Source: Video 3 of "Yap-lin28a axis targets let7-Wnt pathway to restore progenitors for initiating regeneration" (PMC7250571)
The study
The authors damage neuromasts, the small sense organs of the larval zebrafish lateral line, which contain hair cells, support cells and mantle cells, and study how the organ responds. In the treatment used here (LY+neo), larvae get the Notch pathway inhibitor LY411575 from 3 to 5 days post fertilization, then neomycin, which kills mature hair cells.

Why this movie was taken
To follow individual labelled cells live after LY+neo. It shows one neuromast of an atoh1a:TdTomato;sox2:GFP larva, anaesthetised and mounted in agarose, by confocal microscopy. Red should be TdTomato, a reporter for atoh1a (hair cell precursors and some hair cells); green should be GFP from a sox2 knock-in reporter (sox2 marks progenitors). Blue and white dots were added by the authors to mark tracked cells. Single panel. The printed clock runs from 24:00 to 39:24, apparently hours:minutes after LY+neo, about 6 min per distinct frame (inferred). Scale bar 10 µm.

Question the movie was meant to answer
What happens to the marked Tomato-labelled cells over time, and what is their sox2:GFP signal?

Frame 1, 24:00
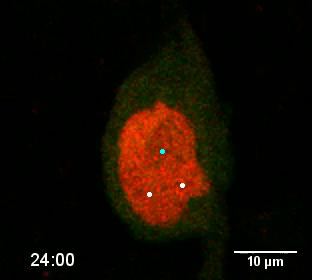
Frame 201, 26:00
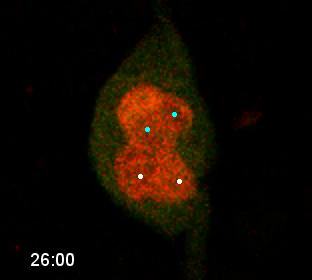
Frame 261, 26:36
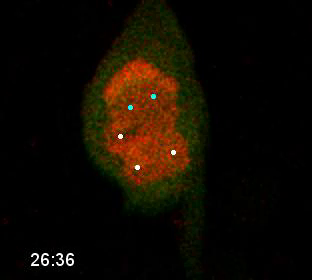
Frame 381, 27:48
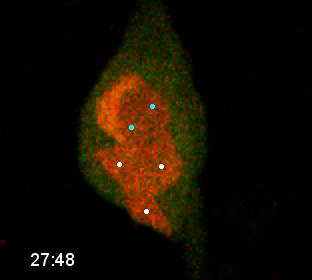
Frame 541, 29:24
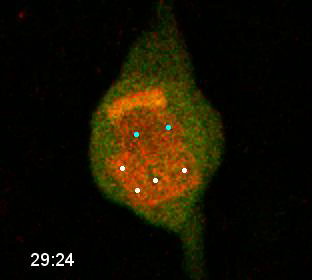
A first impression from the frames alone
The brightest atoh1a-reporter neighbour shows no division, becomes strongly double-positive and stays pressed against the hair-cell-like pair for 15 hours. Seen: this untracked territory is more orange than the rest of the cluster early on. It shows no resolved division and changes from mass to cap, crescent, bar and wedge along the blue sisters. It ends bright in both reporters while the sisters are dim in both. Inference: it could be a precursor returning to a support-like state without mitosis, a stalled precursor kept from differentiating by contact with the new hair cells (Notch lateral inhibition), or a hair cell precursor that is simply later. Direct conversion would differ from the dividing route of the white cells. Its sox2:GFP also rises with the organ-wide brightening, so a specific gain is not shown.

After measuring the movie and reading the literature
Brightest unmarked neighbour already carried both labels early
In one badly injured fish sense organ, a bright patch that the authors left unmarked stays beside two new hair-cell-like sisters for 15 hours with no division seen, but its green progenitor signal already led the other red cells in the first hour, so the movie does not show a conversion.

What cannot be tested comes first. This is one patch in one neuromast, without z-stacks, a nuclear marker, a Notch readout or any record before 24 h. Whether it is one cell, whether it divided earlier or out of plane, and what holds it in place are open.

The authors followed three Tomato cells: one made two hair-cell-like sisters (blue), two made four sox2:GFP-positive cells (white). Beside the blue cell lies the brightest territory, unmarked. Through 155 time points, two of them defocused, it persists and bends from mass to cap, crescent, bar and wedge. Its edge stays about 4 um from a sister's dot. The three marked divisions show rounded rings by eye; the patch shows none. My automatic ring score missed one visible division and raised a false one, so I do not rely on it.

'Becomes double-positive' is not what the pixels show. In the first hour the patch is already 1.38 times as green as the white cells and above predicted crosstalk (59 against 47). Its raw green then about doubles, but about three quarters of the rim's rise comes in two abrupt steps, at 27:00 and 29:00, shared by all compartments with little change in red. I infer an acquisition or display change. Relative to the rim, the patch goes from 1.73 to 2.17, white from 1.25 to 1.77, blue from 1.32 to 0.72.

Some results go against me. The patch still gains about 25% over the rim, partly in a step near 25:00. Its mask was chosen by brightness, and its early lead is similar in both colours, so optics may contribute. sox2+ cells do increase after 24 h in the paper (Fig 1B). A contact test gave a weak hint for inhibition: the white cell nearest the sisters is greener than the farthest in 60 of 89 time points (1.62 against 1.51). But the farthest, about 9 um away, also becomes green, and the points are not independent.

The simplest account, about 60%, is another of the paper's Tomato+sox2+ cells, a class counted at 12 h, before this movie begins (Fig 5D). The published stills show the patch unlabelled, and the model already draws direct conversion. Non-cycling atoh1a+ cells are known in neuromasts, and Atoh1 occurs in some mouse supporting cells.

What is left is small: one untracked neighbour, with no division seen in 15 hours. Imaging in 3D with a nuclear label from before 12 h would decide it.

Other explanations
A. Geometry or concentration (compact or better-focused cell), about 20%. For: early excess over whites alike in red 1.41 and green 1.38. Against: later the green excess shrinks while the red does not.

B. Two or more cells, or a division before 24 h or out of plane, about 40%; overlaps with the main explanation. For: no boundary marker; blue division plain in only 1-2 time points. Against: continuous patch, no ring by eye.

C. sox2 gain during the movie without mitosis, about 12%. For: cap/rim rises about 25%, with a cap-biased step near 25:00; sox2+ cell counts really rise between 24 and 48 h after LY+neo (Fig 1B), so not all organ-wide brightening need be instrumental. Against: starts elevated; whites rise more.

D. Held back by Notch from the new pair, about 10%. For: adjacency; the source introduction gives this as known biology; the nearer white cells are slightly greener (60 of 89 time points), a weak result with serially dependent points and a possible tissue-edge confound. Against: the green lead precedes the pair (though not its mother cell); the farthest white, about 9 um away, also reaches 1.68 of rim against 1.78 for the nearest. No Notch readout.

E. Late hair-cell precursor, about 10%. For: TdTomato stays high. Against: green does not fall as in the blue sisters. Open beyond 39:24.

F. Bleed-through alone, under 5%: 59 observed, 47 predicted.

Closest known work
NEAREST, opened: PMC7250571 (source). Same: Tomato+ cells that are sox2+ after LY+neo. Left as new: only the history of one unmarked patch with no division seen over 15 h.

PMC6363392 (opened, passages): atoh1a in non-cycling and cycling progenitors; a Notch reporter active in central support cells beneath hair cells. Differs: no such severe injury, no history of one double-labelled cell.

PMC4318345 (opened, passages): Atoh1 in some mouse supporting cells that do not become hair cells. Differs: mouse, no injury.

PMC6433462 (opened, one passage matched): distinct progenitor populations; no case found there.

PMC3652277 (Driver 2013): not available, title only.

Searches 23-28, 31, 32 returned no closer case, judged by title and opening.

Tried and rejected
Ring index: first version failed on the dots; the repaired one misses one of three visible divisions and has a false top hit, so it is not used as evidence. Raw green rise: not evidence of conversion because of the common steps. Refocus as cause of the steps: unlikely because red hardly changes; an acquisition or display change is inferred. Shot-noise ratio did not settle it (0.63 to 0.66; 0.81 to 0.62). Bleed-through alone: rejected. My earlier statement that white cells away from the pair end the same was untested when first written; tested now, it is only partly true. Segmented cap core area, 16.0 to 13.3 um2, depends on the threshold and is not used.

